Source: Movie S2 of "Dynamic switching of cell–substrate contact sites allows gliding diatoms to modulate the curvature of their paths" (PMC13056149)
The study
The authors track single cells of Craspedostauros australis, a diatom with a rigid silica cell wall that glides over surfaces using adhesive strands secreted through slits in the wall (raphes). They ask what sets the shape of a cell's path.

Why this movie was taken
It is part of the basic description of gliding, showing the track of one individual cell. Cells from a monoclonal culture, with no treatment stated, were settled in artificial seawater on glass coverslips (hydrophobically coated in the standard assay) under even illumination, without chemical gradients. Brightfield, 4× objective, 1 frame per second for one hour; clock in seconds at top right. Contrast was inverted and the images made binary, so cells are white on black, without internal detail. There is no fluorescent marker. Magenta is an overlay, apparently from the tracking software (TrackMate): outlines around detected cells and the track line. The small white specks are not explained. Single panel; scale bar 200 µm.

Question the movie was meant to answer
What path does a single gliding cell follow over an hour under uniform conditions, and how does the shape of that path compare from one time to another?

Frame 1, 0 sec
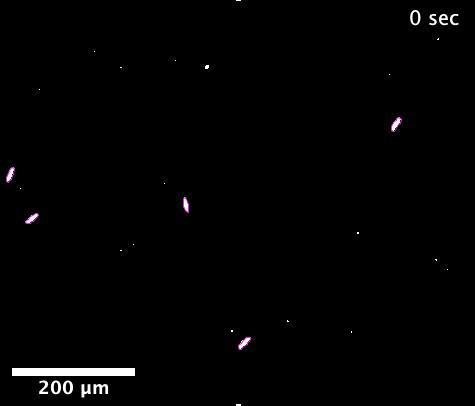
Each elongated body is a single *Craspedostauros australis* cell, about 25 µm long, inside a silica wall too rigid to bend or extend a leading edge. To move, it secretes adhesive strands through the raphe slits and pulls on them where they stick to the glass. Work on this and other raphid diatoms suggests that myosin motors, running along actin bundles beneath each raphe, drag the strands rearward and push the cell forward roughly along its long axis. Motors can drive either way, so diatoms commonly reverse without turning round. Steering probably depends on raphe shape, on which raphe segment is attached, and on where the strands grip.

The even light and lack of chemical gradients give cells no obvious external direction to follow. The movie therefore asks what path one cell makes by itself over an hour, and whether that path keeps its shape.

At the start, five outlined cells lie well apart, the closest pair roughly 80 µm from each other, so contact should not yet influence them. Their long axes point in different directions, with no obvious shared alignment. No track has been drawn, and a single binary frame cannot show which cells are gliding, which end leads, or how firmly each is attached.

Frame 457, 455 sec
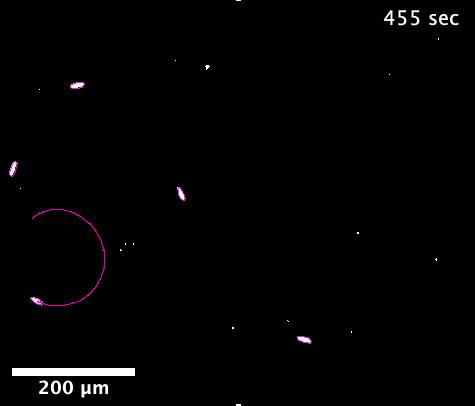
The tracked cell (lower of the two that began near the left edge) glides along an almost perfect arc, turning steadily clockwise in this view without visible reversal. It has covered roughly 320 µm, about two-thirds of a circle some 80 µm in radius. Its long axis stays close to the path's tangent, as expected if traction along the raphe drives it forward.

The cell speeds up from roughly 0.55 to 0.9 µm/s while the radius hardly changes, so it turns by a similar angle per micrometre travelled. That argues against a fixed turning rate in time and suggests a geometric constraint, probably raphe curvature in the rigid wall; a stable asymmetry in strand attachment could do the same. Its heading sweeps through most directions, so it is not following one fixed external direction.

The central cell stays nearly still for about 150 s, then creeps some 20 µm, so clonal cells on the same glass differ in activity.

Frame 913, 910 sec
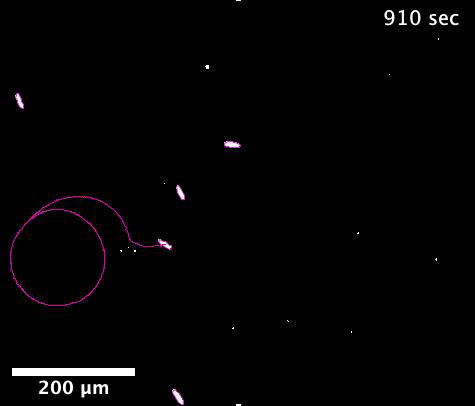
The tracked cell completes its circle, passing within a few micrometres of its starting point near 620 s, then leaves its old path on a second clockwise arc, flatter at first (about 107 µm in radius, then about 82 µm). It does not simply retrace any secreted trail. Curvature stays similar as the cell reaches about 1.1–1.2 µm/s, supporting a geometric constraint. The widening, however, is too quick for a change in the silica raphe, so strand attachment probably adjusts the turn.

Near 800 s the cell meets a cluster of specks and stands almost still for about 40 s, with specks touching or just ahead of its leading tip. It then swings by roughly 40° and moves off on a short counterclockwise bend, briefly reaching nearly 1.9 µm/s before slowing again. The same end leads throughout, so this change of turning sense needs no reversal. Some specks shift, so contact probably blocked the cell and disturbed its grip; a coincidental switch of the attached raphe segment remains possible.

The cell near the left edge creeps along a gentle counterclockwise arc, so turning sense is not shared by all cells in this clonal culture.

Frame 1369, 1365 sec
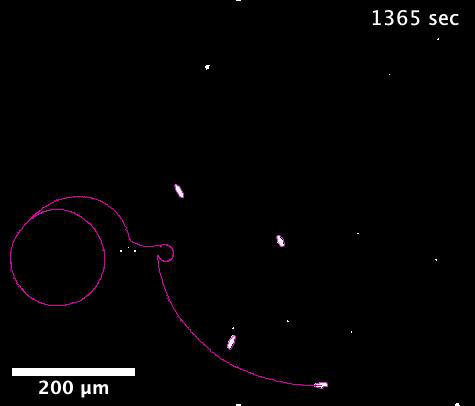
The tracked cell probably changes which part of its adhesive machinery bears load, because it switches to a new gait. After the bend it moves slowly, roughly 0.4 µm/s including pauses, round most of a clockwise loop only about 13–14 µm in radius. Its body points about 25° inward of the path, so the leading half cuts inside while the rear sweeps wide. That fits traction from the leading half alone rather than a swing about one fixed pole. In contact imaging of another cell from this study, tight loops appear while one half of the cell has lifted off the glass.

The cell stands still for roughly 40 s, then near 1075 s reverses: the track forms a cusp while the body keeps its orientation, so the former rear now leads, as expected if the motors switch direction. After a brief hesitation it speeds up to about 1.3–1.4 µm/s on a smooth counterclockwise arc of roughly 250 µm radius. The loop and this arc bend toward the same flank, so a body asymmetry may persist, but this range of radii means one fixed raphe curvature, favoured earlier, cannot suffice.

One cell passes about 60 µm from the tracked cell and another crosses its fresh track without following it, while the cell nearest the loop stays almost still.

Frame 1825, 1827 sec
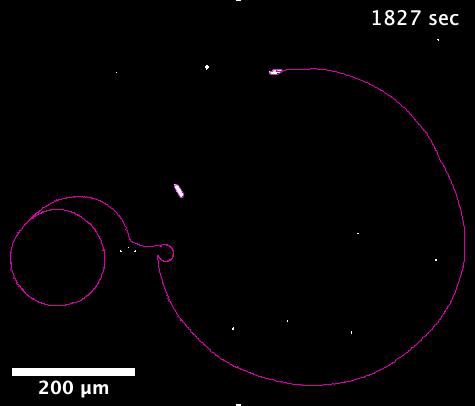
The tracked cell settles into one stable gliding state, holding a counterclockwise arc of about 250 µm radius for some 800 µm and turning through roughly 190° with no cusp. The same end still leads. Its speed climbs from about 1.5 to 2 µm/s without tightening or opening the turn much, so steering again follows distance travelled rather than time. Probably the same raphe segments stay engaged, with their shape setting the curve, while more active motors or lower strand drag raises the speed.

Near 1655 s the path briefly flattens, then returns to a similar radius. A momentary slip or change in strand grip could explain this; no obstacle is visible there. The recovery suggests the cell has a preferred curvature within this run, although its earlier arcs show that this preference can change.

The cell that had crossed the fresh track reverses near 1385 s without turning round and crosses it again, still without following it. Another cell, which had come in from the lower edge, crosses to the left edge at over 3 µm/s. It passes about 50 µm from the central cell, the quiet neighbour of the small loop, which stays put.

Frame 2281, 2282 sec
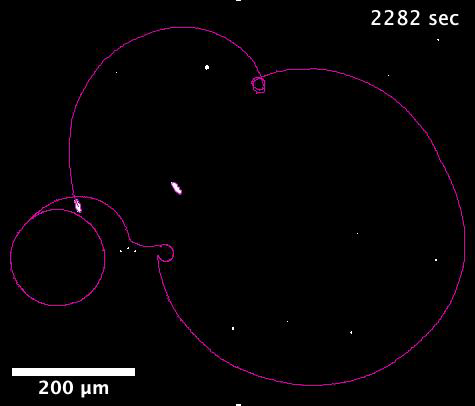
The tracked cell probably shifts its load onto one half of its raphe system again, because it nearly stops near 1845 s, then pivots out of its broad arc into a tight counterclockwise loop at only 0.7–1 µm/s. It makes about one and two-thirds turns with a radius of 9–11 µm, less than half its length. The body points about 45° inward of the path, so the leading half cuts inside and the rear sweeps wide, more strongly than in the first loop. Traction from the leading half alone would produce both the pivoting and the slowing, though resistance from stuck strands would look similar. No speck lies close by, so the switch needs no visible obstacle and probably arises within the cell. The body turns steadily and the same end leads before, during and after the loop, so the cell shows no reversal here.

Near 1988 s the body swings back into line with the path and the cell speeds up to about 2 µm/s, as if both halves pull again. Broad gliding resumes with the same turning sense, at about 150 µm radius, then opens through 190 to nearly 280 µm, so its grip is probably still settling. Within earlier runs curvature hardly depended on speed, but both tight loops were slow, so a shared change in attachment may set both.

By 2282 s it crosses its early path without following it. The quiet neighbour creeps about 5 µm.

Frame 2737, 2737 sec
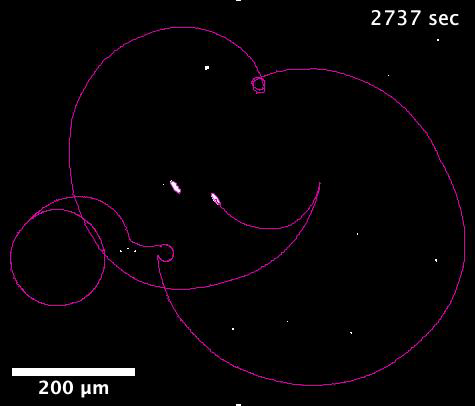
The tracked cell flips its direction of travel again. It glides at about 1.5–1.9 µm/s on a counterclockwise arc of about 190–210 µm radius with briefly straighter stretches, then near 2600 s draws a sharp cusp and backs away within about 10 s. Its body keeps its orientation through the cusp, so the trailing end becomes the leading one, as expected if the motors switch direction. No speck or cell lies close to the cusp, so an internal trigger is plausible.

The return path curves clockwise with a radius of only about 85–105 µm, close to the clockwise arcs of the first 15 minutes. Because the same end led through the last tight loop, these two cusps are the only reversals seen, and the cell's original leading end now leads again with its original curvature. That suggests each travel direction has its own steering geometry, probably a different raphe segment bearing load. Both arcs bend toward the same flank, as at the first cusp, which supports a lasting body asymmetry.

The quiet neighbour, still about 70 µm away, barely moves.

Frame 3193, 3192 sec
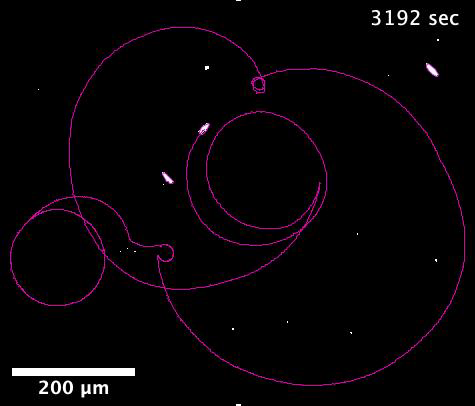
The tracked cell stays in the clockwise state it entered after the second cusp, completing about one and a quarter turns without another reversal, so the same end still leads. The first turn has a radius of about 90–97 µm. The next widens to roughly 110–115 µm, so the path opens outward instead of closing. Speed stays near 1.7–1.8 µm/s, so the widening does not need a speed change; since the silica cannot reshape this fast, a drift in where or how firmly strands grip is more likely.

In the first 15 minutes the cell made clockwise arcs of about 75–107 µm at roughly a third to two-thirds of this speed. The return of similar curvature supports a steering geometry tied to travel direction, probably set by the engaged raphe segment.

The cell crosses its own older path without following it and passes the quiet neighbour twice, at about 53 µm near 2758 s and about 27 µm near 3136 s, without a kink. The neighbour creeps along its long axis around both passes: about 7 µm starting roughly 20 s after the first, and about 9 µm starting as the cell comes within 50 µm on the second. A disturbance or signal is possible, but it has also crept with no cell near, so chance remains open. Another cell appears at the upper right.

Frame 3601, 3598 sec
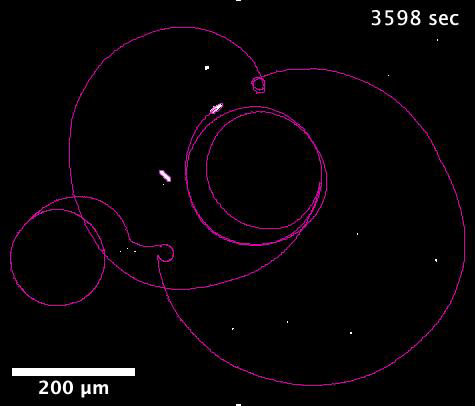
The tracked cell holds its clockwise gliding state for one more full turn, without a cusp and at 1.7–2 µm/s. The radius stays near 108–111 µm until about 3490 s, then opens to about 130 µm over the last 100 s. Motor direction and load-bearing raphe segment therefore probably remain unchanged, while strand grip still drifts after a steady spell.

Near 3345 s the cell passes within a few micrometres of where it reversed about 12 minutes earlier and glides on. This argues against a fixed surface feature there and favours an internal trigger. It nearly overlies its previous turn along one stretch, then leaves outward. Equal curvature explains the overlap, though brief trail guidance is possible.

The quiet neighbour stays still until the cell passes about 30 µm away near 3530 s, then creeps about 5 µm starting some 35 s later. This is the third pass followed or accompanied by a creep, yet another cell passed at about 50 µm earlier without effect and some creeps came with no cell near, so contact or signalling is not established. The upper-right cell probably reverses at the field edge, backing away without turning round.

Over the hour, the path consists of runs with preferred curvatures, joined by abrupt switches and slow tight loops.

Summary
*Craspedostauros australis* glides by gripping the glass with strands secreted through its raphes; other work suggests that myosin on actin bundles pulls them, because the motors run opposite to the cell and reverse when it reverses (PMC11420354). The rigid cell cannot bend, so it probably steers through raphe geometry and strand grip.

The tracked cell first circled clockwise at about 75–80 µm radius, closing the circle near 620 s and starting a second, wider arc. Near 800 s it met specks, stood still for about 40 s and bent away. It made a slow loop of 13–14 µm radius, paused, reversed near 1075 s, then held a counterclockwise arc of about 250 µm until after 1827 s, accelerating to 2 µm/s. By 2282 s it had made another slow loop, of 9–11 µm, without reversing, and left on a counterclockwise arc of roughly 150–280 µm. It reversed again near 2600 s and circled clockwise to 3598 s at about 1.8 µm/s, its radius widening from about 90–97 µm to 110 µm and finally about 130 µm. Probably, motor direction and the load-bearing raphe segment define each run, while changing grip adjusts it. Other cells crept, crossed the field or barely moved.

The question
The cell follows neither a straight line nor one repeated circle. Its path joins long, smooth arcs through kinks, tight loops and two cusps. Curvature persists within runs but differs between them: about 75–107 µm clockwise (0, 910 s), 250 µm counterclockwise (1827 s), roughly 150–280 µm counterclockwise (2737 s), then 90–130 µm clockwise (3598 s). Similar clockwise curvature returns after the second reversal, so shapes can recur without the path repeating.

The movie clearly answers what path this cell took and how its shape changed. It only partly answers what is typical, because one track is shown, and it cannot reveal the mechanism, because raphes and strands are invisible.

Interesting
1. One end leads in both clockwise periods and the other end in the counterclockwise period between them. Both reversals change turning sense, yet the path bends toward the same body flank, apart from a short bend after the specks. Each travel direction may use a different raphe segment on an asymmetric cell. Fairly sure of the pattern, since the body can be followed through both cusps and both loops; unsure how general it is, with only two reversals. Test: mark one pole, track many reversals, and image each cell's raphes afterwards by electron microscopy.

2. Both tight loops are slow and precede a new arc; the second has no visible obstacle. In both the body points inward of the path, by about 25° and 45°, so the leading half cuts inside. Only that half may be pulling, as contact imaging of another cell in this study shows one half lifted during tight loops. Fairly sure of the pattern, less sure of the cause in this cell. Test: map contact by interference reflection microscopy through many loops, label strands, and vary surface adhesion.

3. Gliding speed roughly triples over the hour, while curvature within runs hardly follows it. Drive and steering may be controlled separately. Moderately sure, from one cell. Settling or illumination could cause the acceleration. Test: vary settling time and light, and reduce myosin activity with graded inhibitor doses while measuring curvature.

